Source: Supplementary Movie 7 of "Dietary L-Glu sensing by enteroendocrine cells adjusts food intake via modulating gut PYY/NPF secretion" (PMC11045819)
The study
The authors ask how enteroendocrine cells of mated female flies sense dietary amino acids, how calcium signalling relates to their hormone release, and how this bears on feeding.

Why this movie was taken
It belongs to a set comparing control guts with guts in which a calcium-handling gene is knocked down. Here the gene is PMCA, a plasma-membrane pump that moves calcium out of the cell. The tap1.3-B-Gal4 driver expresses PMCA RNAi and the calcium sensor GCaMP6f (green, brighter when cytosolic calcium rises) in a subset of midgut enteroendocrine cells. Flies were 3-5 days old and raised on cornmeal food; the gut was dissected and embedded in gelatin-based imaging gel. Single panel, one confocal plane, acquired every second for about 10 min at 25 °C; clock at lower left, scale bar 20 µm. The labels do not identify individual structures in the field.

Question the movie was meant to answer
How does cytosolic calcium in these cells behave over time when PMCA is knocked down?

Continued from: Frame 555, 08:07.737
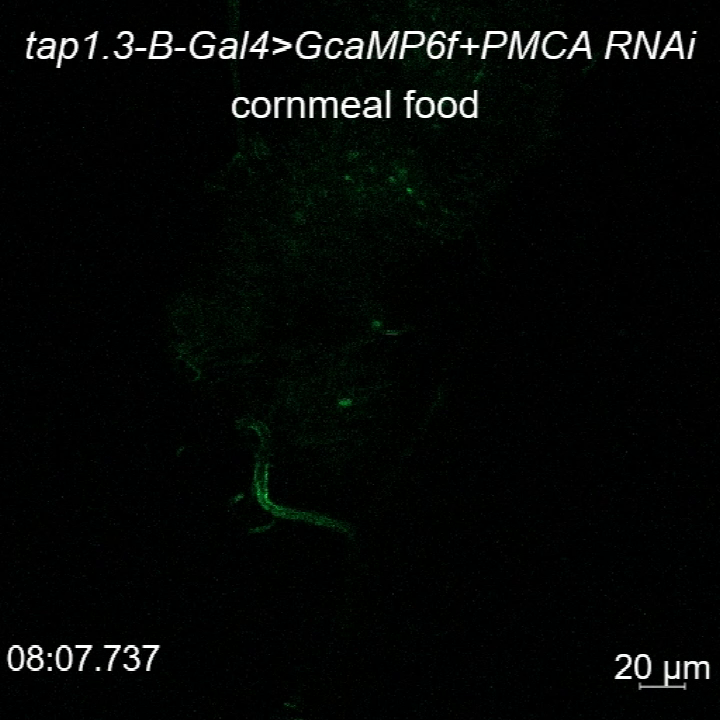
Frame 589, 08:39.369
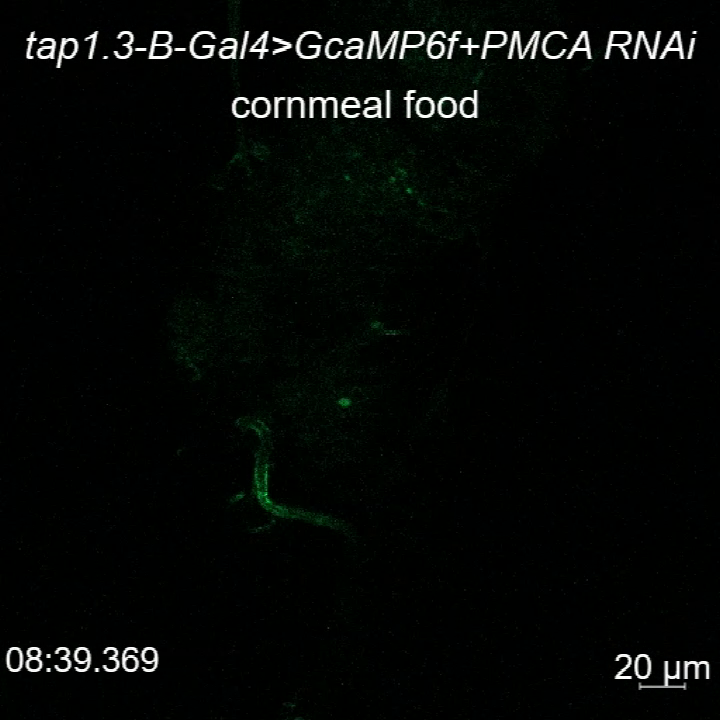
Neither probable enteroendocrine cell has a clear calcium event in these 32 seconds. The one near the trachea dims slightly, then strengthens a little from about 08:30, reaching only about half the GCaMP6f signal of its earlier high phase. Its neighbour sinks to its dimmest level of the recording so far. If the small upward drift is calcium, entry or ER release is slightly exceeding the remaining clearance in one cell; it is close enough to flicker that I would not call it a new high phase. The low neighbour suggests that low calcium remains reachable in the same gut despite PMCA knockdown.

The autofluorescent trachea is by now some 10 percent dimmer than at the start, so slow fading of the image may make both cells look slightly lower than they are. That is far too small to explain the earlier threefold to fourfold changes. The far puncta show no flash.

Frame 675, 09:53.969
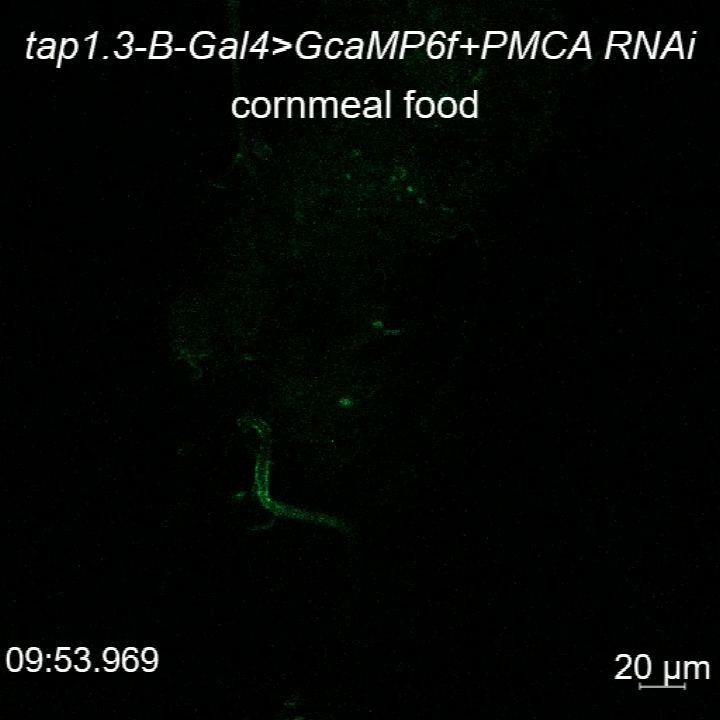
The two probable enteroendocrine cells stay in a low, quiet state. The one near the trachea holds a modest GCaMP6f signal, about half its earlier high phase, dips slightly around 09:00 to 09:14, recovers by 09:22 and weakens again by 09:53. Its neighbour stays near its low level, with nothing beyond flicker. If the small swings are calcium, entry or ER release in the first cell is staying close to the remaining clearance.

The tracheal walls, the strand and the far puncta change little.

Near ten minutes, then, the two cells have shown a few slow, irregular rises, all before 08:00, with no fast spikes; their main high phases partly overlapped. Cells in the matched control gut of this set behave differently: four that I could follow flash briefly, for about 4–22 seconds at a time, some 4–13 times in ten minutes. Rises are therefore fewer and slower in this PMCA-knockdown gut, though one gut of each kind cannot establish the effect.

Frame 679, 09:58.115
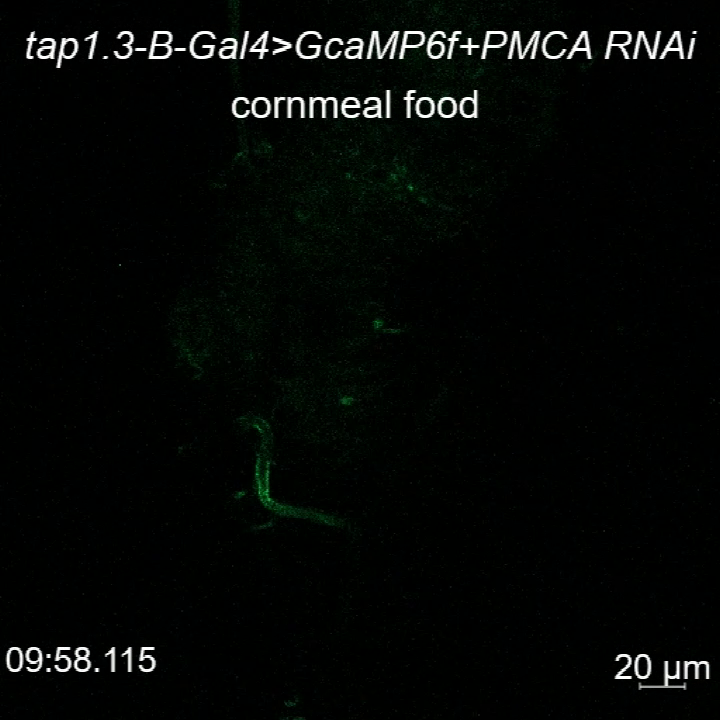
Neither probable enteroendocrine cell shows a new calcium event in the last 4 seconds. The one near the trachea is slightly dimmer and its neighbour slightly brighter, each by no more than earlier flicker, while the cells and trachea shift by about half a micrometre or less.

The recording therefore ends with both cells low: the cell near the trachea is back at the level of its earlier dim phases, and its neighbour is close to its own. If the slow swings were calcium, each cell repeatedly shifted its balance between entry or ER release and the clearance left after PMCA knockdown, and both could still come back down. The steady cell widths and surrounding tissue favour that reading over movement through the confocal plane. A calcium-insensitive marker in the same cells would be needed to settle it, and hormone release was not measured here.

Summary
Enteroendocrine cells couple cytosolic calcium to hormone vesicle release. Entry and ER release raise calcium; PMCA, SERCA and exchangers lower it. Here PMCA is knocked down in GCaMP6f-expressing cells. Two probable enteroendocrine cells start bright, and both lose about 40–55 percent of their signal in the first 35 seconds, then hold level. The cell further along the gut rises slowly from about 01:28, peaks near 02:00 and falls to about a fifth of that by 03:00. It rises again from about 04:40, peaks near 05:43 and is low by 06:22; a third rise, near 07:06, is only half as strong. The cell near the probable trachea drifts down to 03:00, rises nearly threefold between 04:32 and 04:50, stays high for about two minutes and is low again by 07:00. After 08:00 neither has a clear event, and both end low. Throughout, the cells keep their width, and the trachea, adjacent strand and background do not follow them. Calcium change is therefore a better explanation than movement through the single confocal plane, though without an inert marker it is not proved.

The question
The movie largely answers this for two cells in one gut. Their signal is neither permanently high nor a train of fast spikes. It makes one to three slow rises in ten minutes, each clear one lasting about 45 seconds to two minutes; frames at 05:11 and 07:04 show this best. The matched control gut (Supplementary Movie 4) differs: four cells I could follow flash 4–13 times in ten minutes, for about 4–22 seconds each, mostly peaking within 4–9 seconds and falling in 4–17. Knocked-down cells take about 18 to 50 seconds to rise and 30 to 36 to fall. Fewer, slower cycles fit weakened export. However, cells in another control gut (Supplementary Movie 2) hold plateaus of up to about 90 seconds and decay over tens of seconds, so long high phases alone do not mark PMCA loss; the slow onset is the clearer difference. Independent ex vivo work also found oscillating enteroendocrine cells, at about 15 per 1,000 seconds (PMC9450890). Images come about 4.4 seconds apart, so brief spikes may be missed, and more guts are needed.

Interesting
The rises are gradual, where control cells jump within one or two images. Raised resting calcium could blunt regenerative ER release, or entry alone could drive the rise without release. I favour neither strongly; calibrated resting calcium, and blocking ER release or store-operated entry, would separate them.

The high phases of the two cells overlap near 05:45 but start and end apart. This could be a shared stimulus met by cells of different sensitivity, or chance overlap of independent cells. Chance is likelier with so few events; timing many cells in one gut would tell.

A thin strand beside the further cell keeps its brightness while the body changes about fourfold. It could be a tracheole, or a cell process whose signal differs from the soma. A tracheole seems likelier, since a process of the same cell would probably share its calcium; membrane and tracheal markers would settle it.

The puncta further along the gut persist without a flash. They could be autofluorescent enterocyte granules, or enteroendocrine cells with quiet calcium. Granules seem somewhat likelier given their 2–3 µm size. Imaging a driver-only gut, staining for Prospero, and applying high potassium would test this.

